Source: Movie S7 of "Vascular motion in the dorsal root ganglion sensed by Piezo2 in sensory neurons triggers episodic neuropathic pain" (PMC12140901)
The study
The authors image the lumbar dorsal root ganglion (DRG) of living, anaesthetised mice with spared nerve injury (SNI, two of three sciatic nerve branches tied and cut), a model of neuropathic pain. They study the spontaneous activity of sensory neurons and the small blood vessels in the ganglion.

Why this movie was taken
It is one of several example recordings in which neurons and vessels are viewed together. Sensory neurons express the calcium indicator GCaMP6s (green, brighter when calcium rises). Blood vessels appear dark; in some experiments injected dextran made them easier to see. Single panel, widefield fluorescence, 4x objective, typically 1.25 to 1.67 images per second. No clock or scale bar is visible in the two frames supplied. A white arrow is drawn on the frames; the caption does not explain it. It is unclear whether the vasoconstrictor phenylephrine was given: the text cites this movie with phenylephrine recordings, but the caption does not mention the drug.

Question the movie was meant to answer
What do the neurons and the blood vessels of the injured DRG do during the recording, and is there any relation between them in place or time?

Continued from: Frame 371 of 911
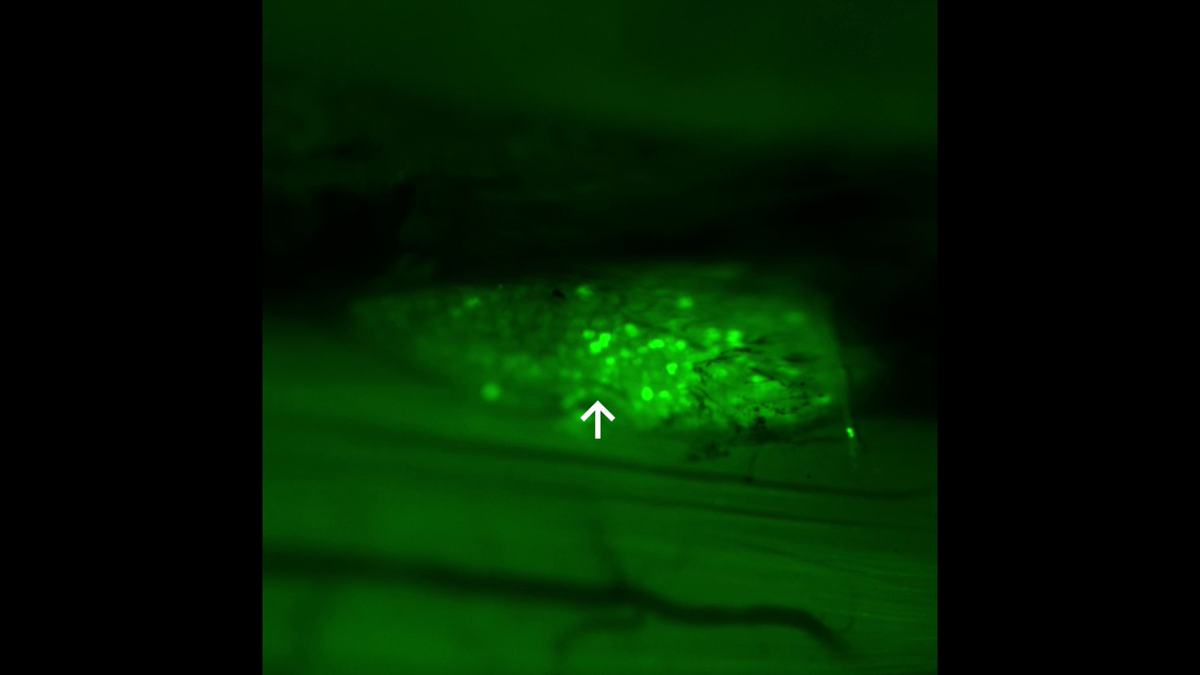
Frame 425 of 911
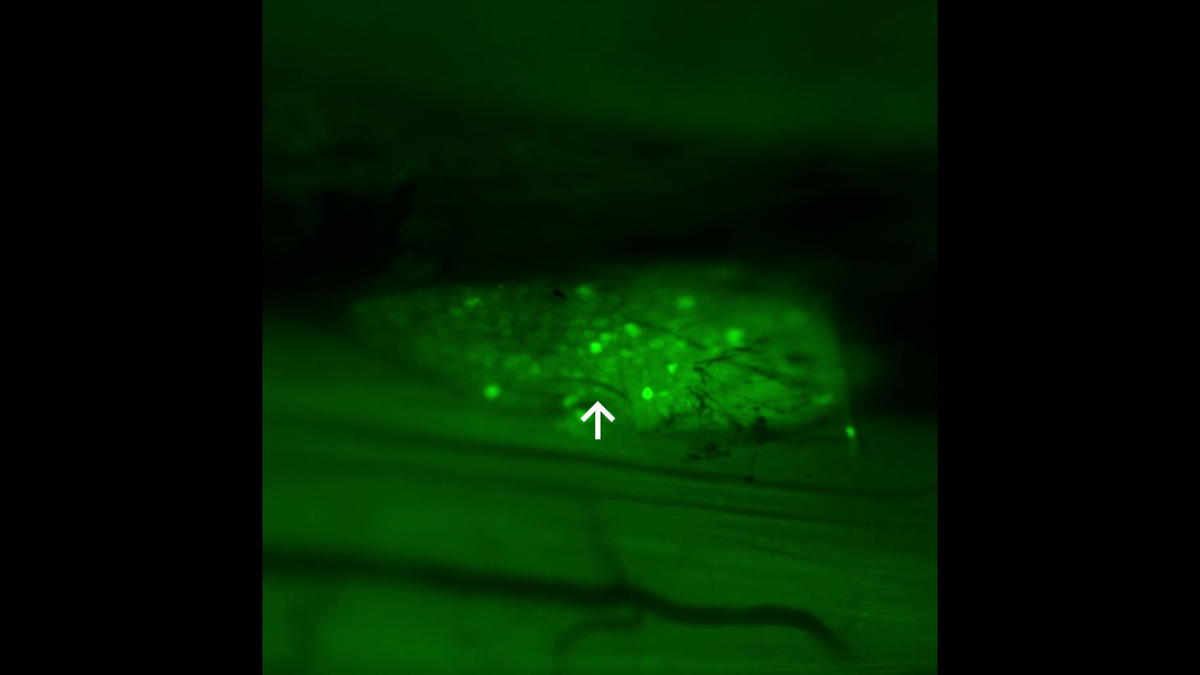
The wave has nearly burned out, and most recruited neurons are returning toward their earlier calcium levels. Over roughly 32 to 43 s the core, the elongated deep group and the broad-end recruits lose GCaMP6s signal without any clear new recruitment. Even the small deep group, recruited last, dims to one distinctly bright soma. Most of this decline is visible by frame 407, in similar focus, so it probably reflects waning firing or depolarisation and calcium clearance. Such recovery argues against widespread irreversible injury, although it does not reveal what stopped the wave. The round cell bright from the start persists, again suggesting high expression or chronic calcium load.

The arrowed vessel-like line becomes much clearer between frames 416 and 425 as narrow-end somata sharpen, so that change is focal. Its course has also begun to change, which focus cannot explain: the narrow-end half bows away from the fibre tract by about a sixth of a soma diameter, while its end beside the old core and the neighbouring somata stay in place. A vessel that is filling or lengthening would bend this way. The tract vessel keeps its calibre.

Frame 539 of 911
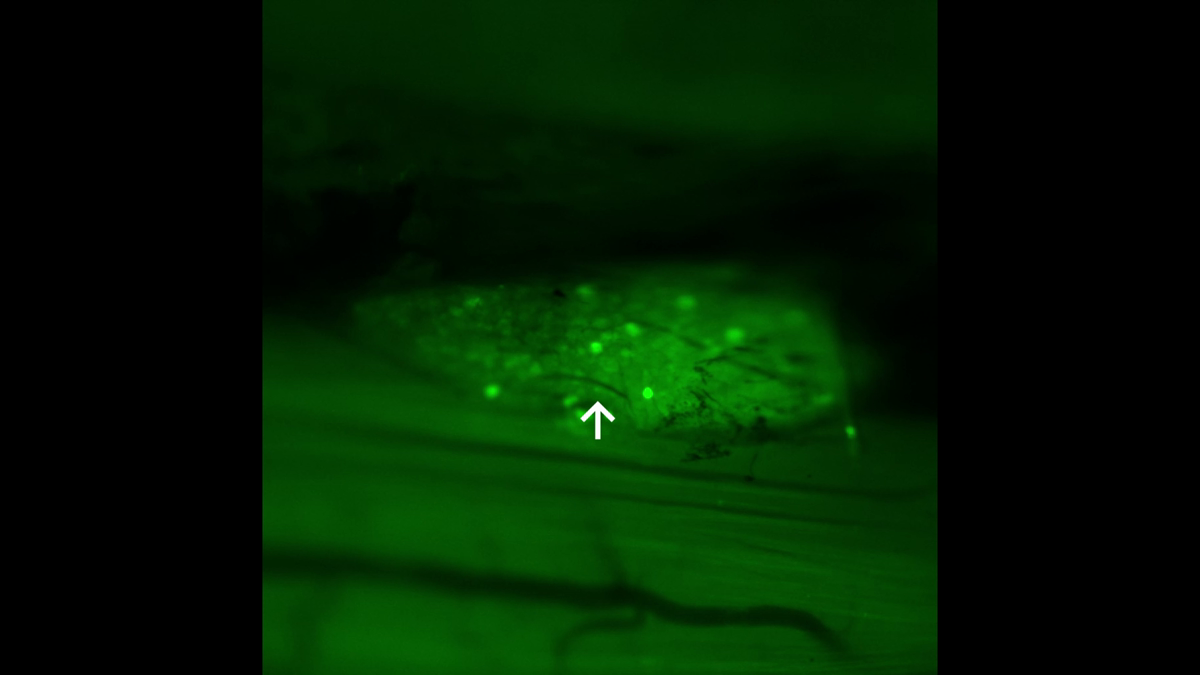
The ganglion has returned to quiet: the last clearly visible late recruits lose their calcium, and no new neuron joins over roughly 68 to 91 s. The small soma on the broad-end side of the old core fades mostly by about frame 482, along with the faint cell beside the bright round soma, and the small deep group loses most of its residual signal. The wave therefore looks like a self-limited episode that did not immediately restart, perhaps because potassium or ATP was cleared, or because the neurons were left less excitable for a time.

The round cell and one soma of the deep group stay bright, so these two may hold calcium chronically, express more indicator or keep firing.

The arrowed vessel-like line changes while the neurons fall silent. It bows a further third of a soma diameter away from the fibre tract, smooths into an arc and becomes traceable farther toward the narrow end, while nearby somata hold their places. Focus sharpens it near frame 527 but cannot move it, so a vessel is probably filling or lengthening. The tract vessel keeps its calibre. Vessel movement here is thus not accompanied by firing.

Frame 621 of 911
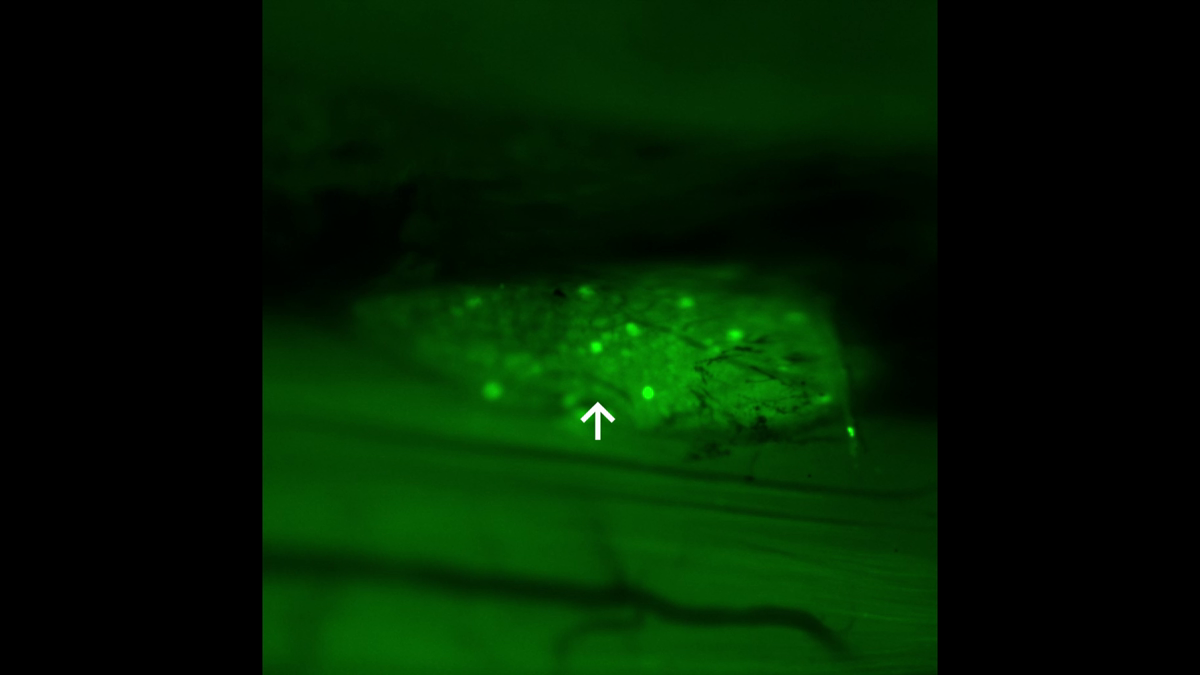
The ganglion stays quiet: no sensory neuron clearly switches on over roughly 49 to 66 s, extending the silence since about frame 482 to some 83 to 111 s. The old core remains at its low GCaMP6s level, while the bright round cell and the persistently bright soma of the deep group hold steady, neither setting off its neighbours. High calcium signal in one cell is therefore not enough to restart a wave, probably because extracellular potassium or ATP stays below the level needed for recruitment, or because neighbours remain less excitable.

The arrowed vessel-like line stays clear through frame 607, creeping about a tenth of a soma diameter farther from the fibre tract, then pales by frame 621. Narrow-end somata blur at the same time and broad-end branches sharpen, so a focal shift explains this paling better than constriction or emptying. The brighter spots at the broad end fit the same shift. The tract vessel keeps its calibre, so slow movement of one possible vessel continues without any neuronal response.

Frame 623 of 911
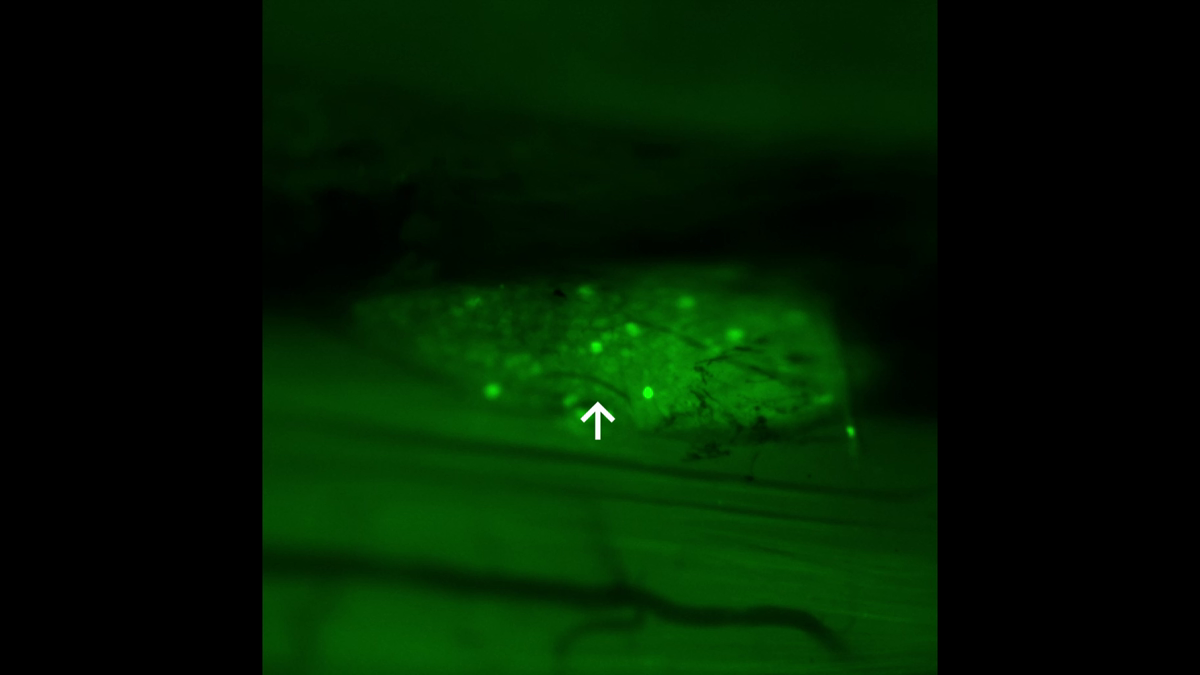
The ganglion stays quiet, and no sensory neuron switches on over about 1.2 to 1.6 s. The bright round cell and the persistently bright soma of the deep group hold their GCaMP6s signal without recruiting neighbours, but so short a step adds little to the silence already described. Tissue inside and outside the ganglion dims together by about 9%, which is illumination rather than falling calcium.

The arrowed vessel-like line, pale at frame 621, is partly back along its arc. The narrow-end somata beside it sharpen as well, while broad-end somata and fine dark branches soften, so the ganglion has probably tilted or moved in depth. Arteriolar smooth muscle and pericytes usually take seconds or longer to change vessel calibre, so a return this fast also argues against constriction followed by relaxation. A brief interruption and return of blood flow could be this quick, but it would not explain the matching focus change. The tract vessel keeps its calibre, so this reappearance shows neither a vascular response nor a link to firing.

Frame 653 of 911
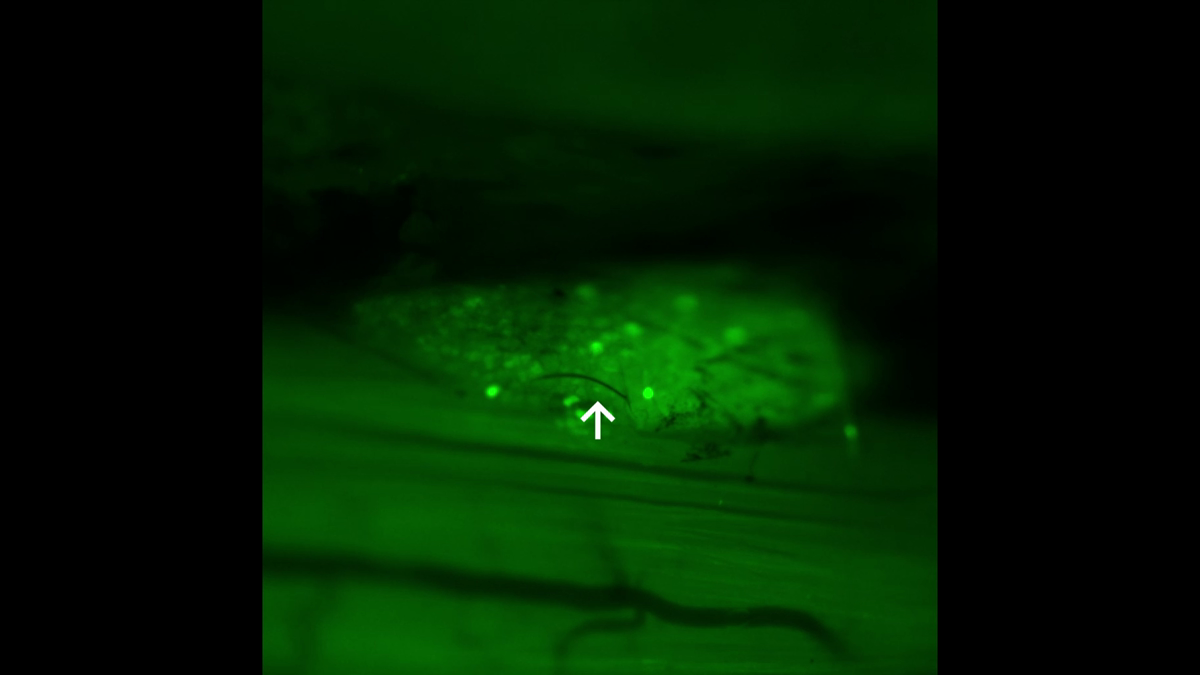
The ganglion stays quiet for another 18 to 24 s, extending the silence since about frame 482 to roughly 103 to 137 s. No sensory neuron clearly switches on. The border somata beside the arrowed line become compact and brighter by frame 628, but silent narrow-end somata sharpen with them while broad-end cells blur, so focus explains this better than a calcium rise. The bright round cell and the persistent soma of the deep group hold their signal without recruiting neighbours.

The arrowed vessel-like line becomes dark and sharp by frame 628 with the same focal shift. From about frame 633 to 653 focus is steadier, and the line keeps its course and width, as does the tract vessel. In comparably sharp focus just before the cluster fired, the narrow-end half of the line was thinner by roughly a quarter, paler and straighter, so the vessel is probably fuller now. That fuller state lasts while the neurons are silent, so sustained filling alone does not drive firing, although flow could still vary unseen.

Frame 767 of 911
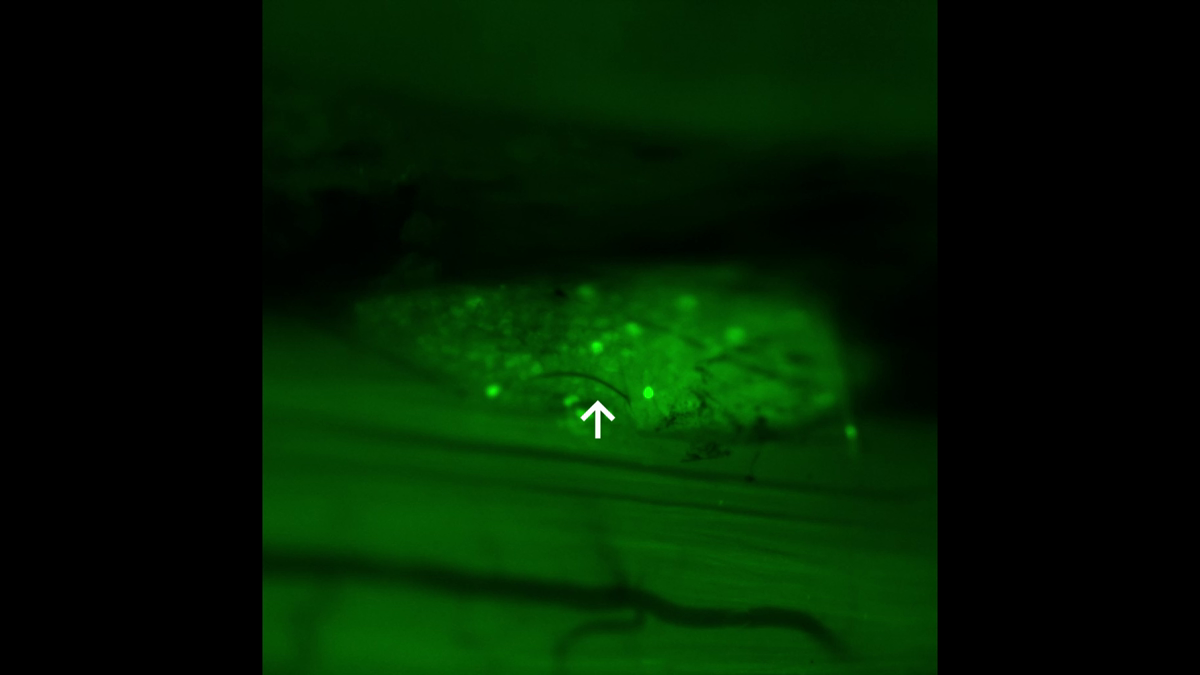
No wave restarts over another 68 to 91 s. The one neuronal change is small: a soma in the old core, between the dark strands and the round cell, brightens between about frames 707 and 725 in steady focus, by roughly a sixth of what core cells reached in the wave, then partly fades. That may be weak ectopic firing in one cell; it recruits no neighbour. The near-silence since about frame 482 now lasts roughly 171 to 228 s, about as long as the wave itself from its clustered start near frame 200. Recruitment therefore looks like a rare event rather than a rhythm with a short period. Probably the trigger has not recurred, or cleared potassium and ATP leave neurons below threshold; lasting refractoriness cannot be tested without a new stimulus. The round cell, the deep-group soma and the border somata beside the arrow remain bright, which fits stable expression or chronic calcium load better than intermittent bursts.

The arrowed vessel-like line creeps about a tenth of a soma diameter farther from the fibre tract and keeps its width through frame 748. It looks slightly paler at frame 767, but narrow-end somata soften with it, so focus is the likelier cause than constriction. The tract vessel also keeps its calibre.

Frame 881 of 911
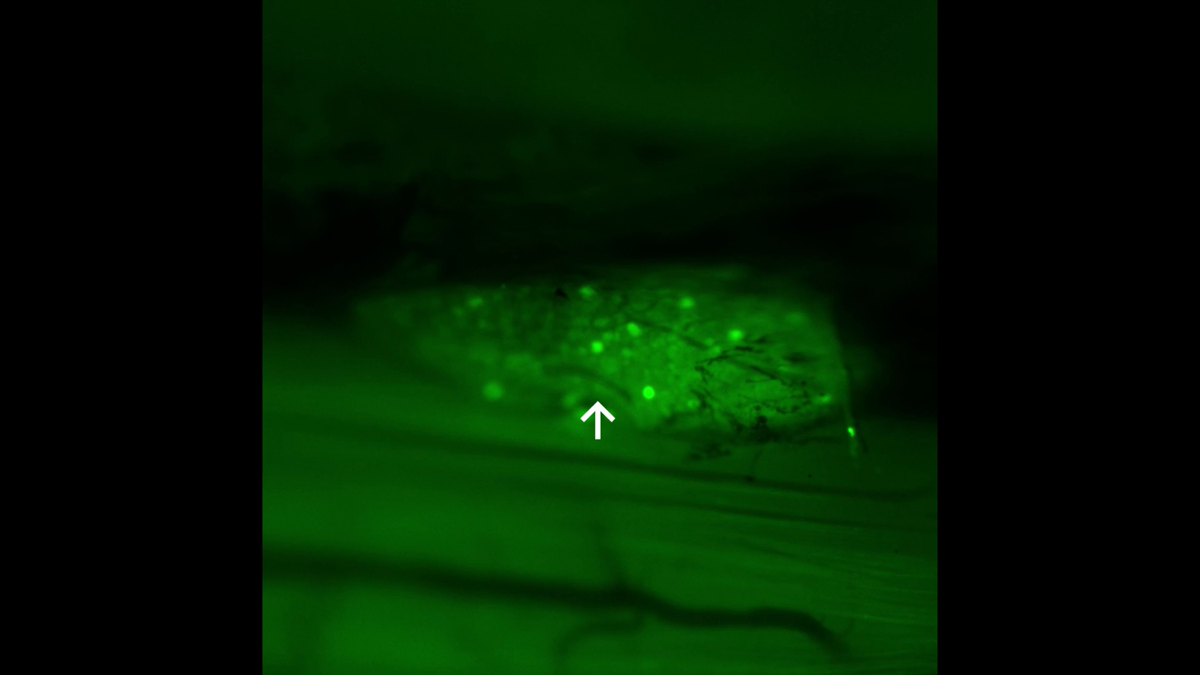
No wave restarts over another 68 to 91 s, extending the near-silence since about frame 482 to roughly 239 to 319 s. One soma in the old core rises a little between about frames 801 and 825, before focus changes, and stays slightly bright without recruiting neighbours, so an isolated cell may be weakly active. Between frames 843 and 862 the broad end comes into focus, as it did while the wave was first spreading, yet the old core shows only dim, separate somata around the persistently bright round cell. The loss of the active patch is therefore real recovery rather than cells lying out of focus. Other broad-end somata look brighter as the dark strands around them sharpen, so a calcium rise there is not established.

The arrowed vessel-like line moves faster than in the previous interval, bowing about a third of a soma diameter farther from the fibre tract by frame 847 and shading a soma it crosses, with no change in width. Afterwards it turns pale and broad as the border somata blur; constriction should narrow a vessel, so defocus explains this better. The tract vessel keeps its calibre. Vessel displacement during this interval thus brings no cluster.

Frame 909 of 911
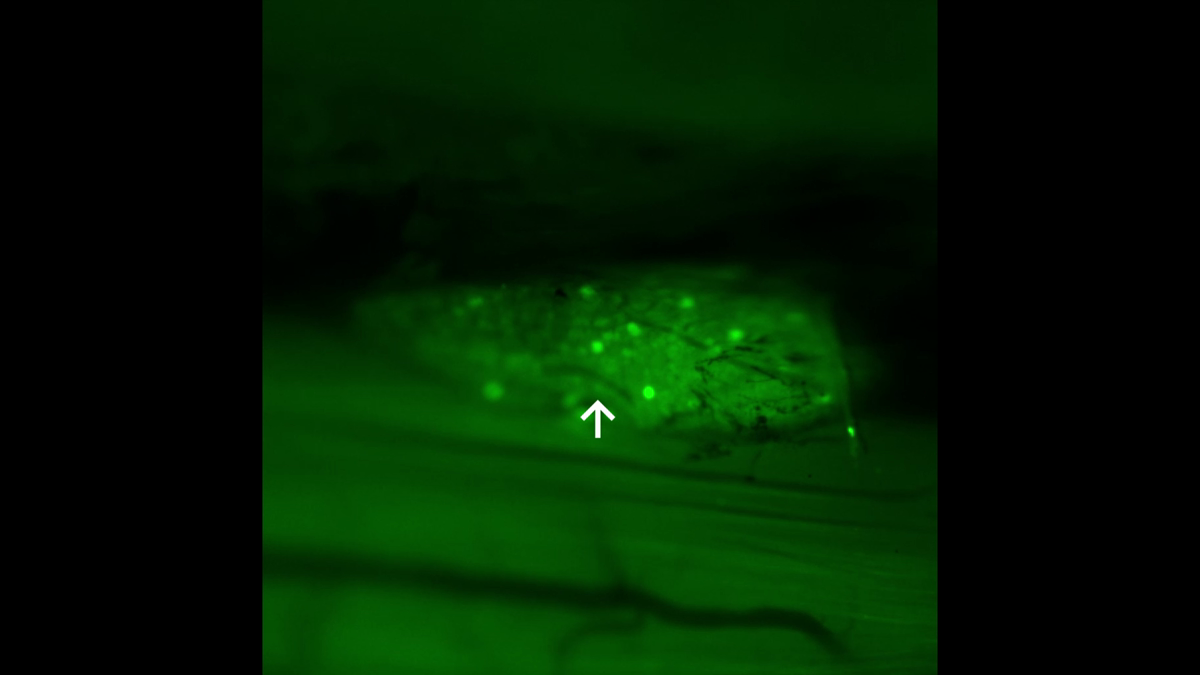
The ganglion ends the recording without another wave: no sensory neuron clearly switches on over roughly 17 to 22 s, and the near-silence since about frame 482 reaches some 256 to 342 s, about one and a half times as long as the wave. The old core stays dim around the bright round cell, apart from the one slightly bright soma, while the deep-group soma also holds its GCaMP6s signal. This suits a single self-limited recruitment episode better than a rhythm of similar period, although a rarer recurrence could fall outside the recording.

The arrowed vessel-like line keeps its pale, broad look and its bowed course, with the border somata beside it equally soft, and the tract vessel keeps its calibre. In this movie the cluster therefore began beside a possible vessel that had appeared abruptly some 29 to 40 s earlier, which links them in place and order. No constriction or dilation accompanied the spread or recovery, and the line's later movement brought no cluster. Changes in flow, or any drug effect, remain untested.

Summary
After nerve injury, sensory somata in the DRG can fire on their own. Here, one soma at the border facing the fibre tract raised calcium at about frame 103 (62–82 s), then a neighbouring site by frame 124; both decayed until about frame 187. A dark, vessel-like line appeared at the arrow between frames 145 and 147 (about 87–118 s), without the narrow end coming into focus. Somata near its tip rose from about frame 183, the early border sites fired again from about 191 and 205, and a tight group beside the persistently bright round cell switched on from frame 195 (117–156 s). Recruitment then moved outward at roughly one soma diameter per 7–9 s, with patchy outliers, to at least 45 somata. No cell clearly joined after about frame 335. Recovery roughly followed the order of recruitment, and the last clear recruits faded around frame 482 (289–386 s). No wave followed through frame 909 (544–727 s); one old-core soma brightened weakly from about frame 707. Diffusing potassium or ATP, or satellite glial coupling, probably carried the wave. The arrowed line meanwhile bowed by about one soma diameter and its narrow-end half became wider and darker, while the large tract vessel kept its calibre.

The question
Partly answered. The neurons produced one self-limited cluster wave. The line is absent in early frames in which the narrow end is sharpest, so its appearance is a real local change, probably blood entering a vessel, not focus; later paling at frames 621 and 850–909 is focal. It appeared 22–29 s before the first soma near its tip and 29–40 s before the core cluster, and it leads to the cluster's origin. In a companion recording (Movie S6) a dark column also advances along the ganglion border before neurons there light up, and its caption places clustered firing after flow onset. In another (Movie S8), captioned as gentle poking of a vessel, a cluster follows. This makes a vascular trigger plausible. Against it, the first border neurons fired before the line emerged, and later filling and bowing brought no cluster. Cause, flow and any phenylephrine effect remain unresolved.

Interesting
1. Abrupt filling may matter more than a filled vessel. The sudden change could stretch adjacent neurons and open mechanosensitive channels; PIEZO2 transcripts occur in mouse DRG neurons of all sizes (PMC6659173). Slow bowing afterwards was silent. Confidence is moderate in the order, low in the mechanism. Test with volumetric imaging of labelled plasma, controlled vessel filling, and mechanosensitive-channel block.

2. The wave skipped some cells and largely spared the narrow end apart from the early somata near the line's tip. Recruits may share a capillary territory, or be axotomised neurons with raised excitability. Confidence in the patchiness is high, in its cause low. Test by retrogradely labelling cut and spared branches, staining for the injury marker ATF3, and blocking gap junctions or ATP receptors.

3. The two early border sites fired, recovered and fired again, beside the cluster's origin. They may mark a sensitised patch primed before the vessel changed, or lie in the same territory. Confidence is low. The bright round cell nearby never changed clearly and did not restart the wave, so high indicator expression could explain it. Test with repeated recordings, ablation of these cells, and a calcium-insensitive reference fluorophore.

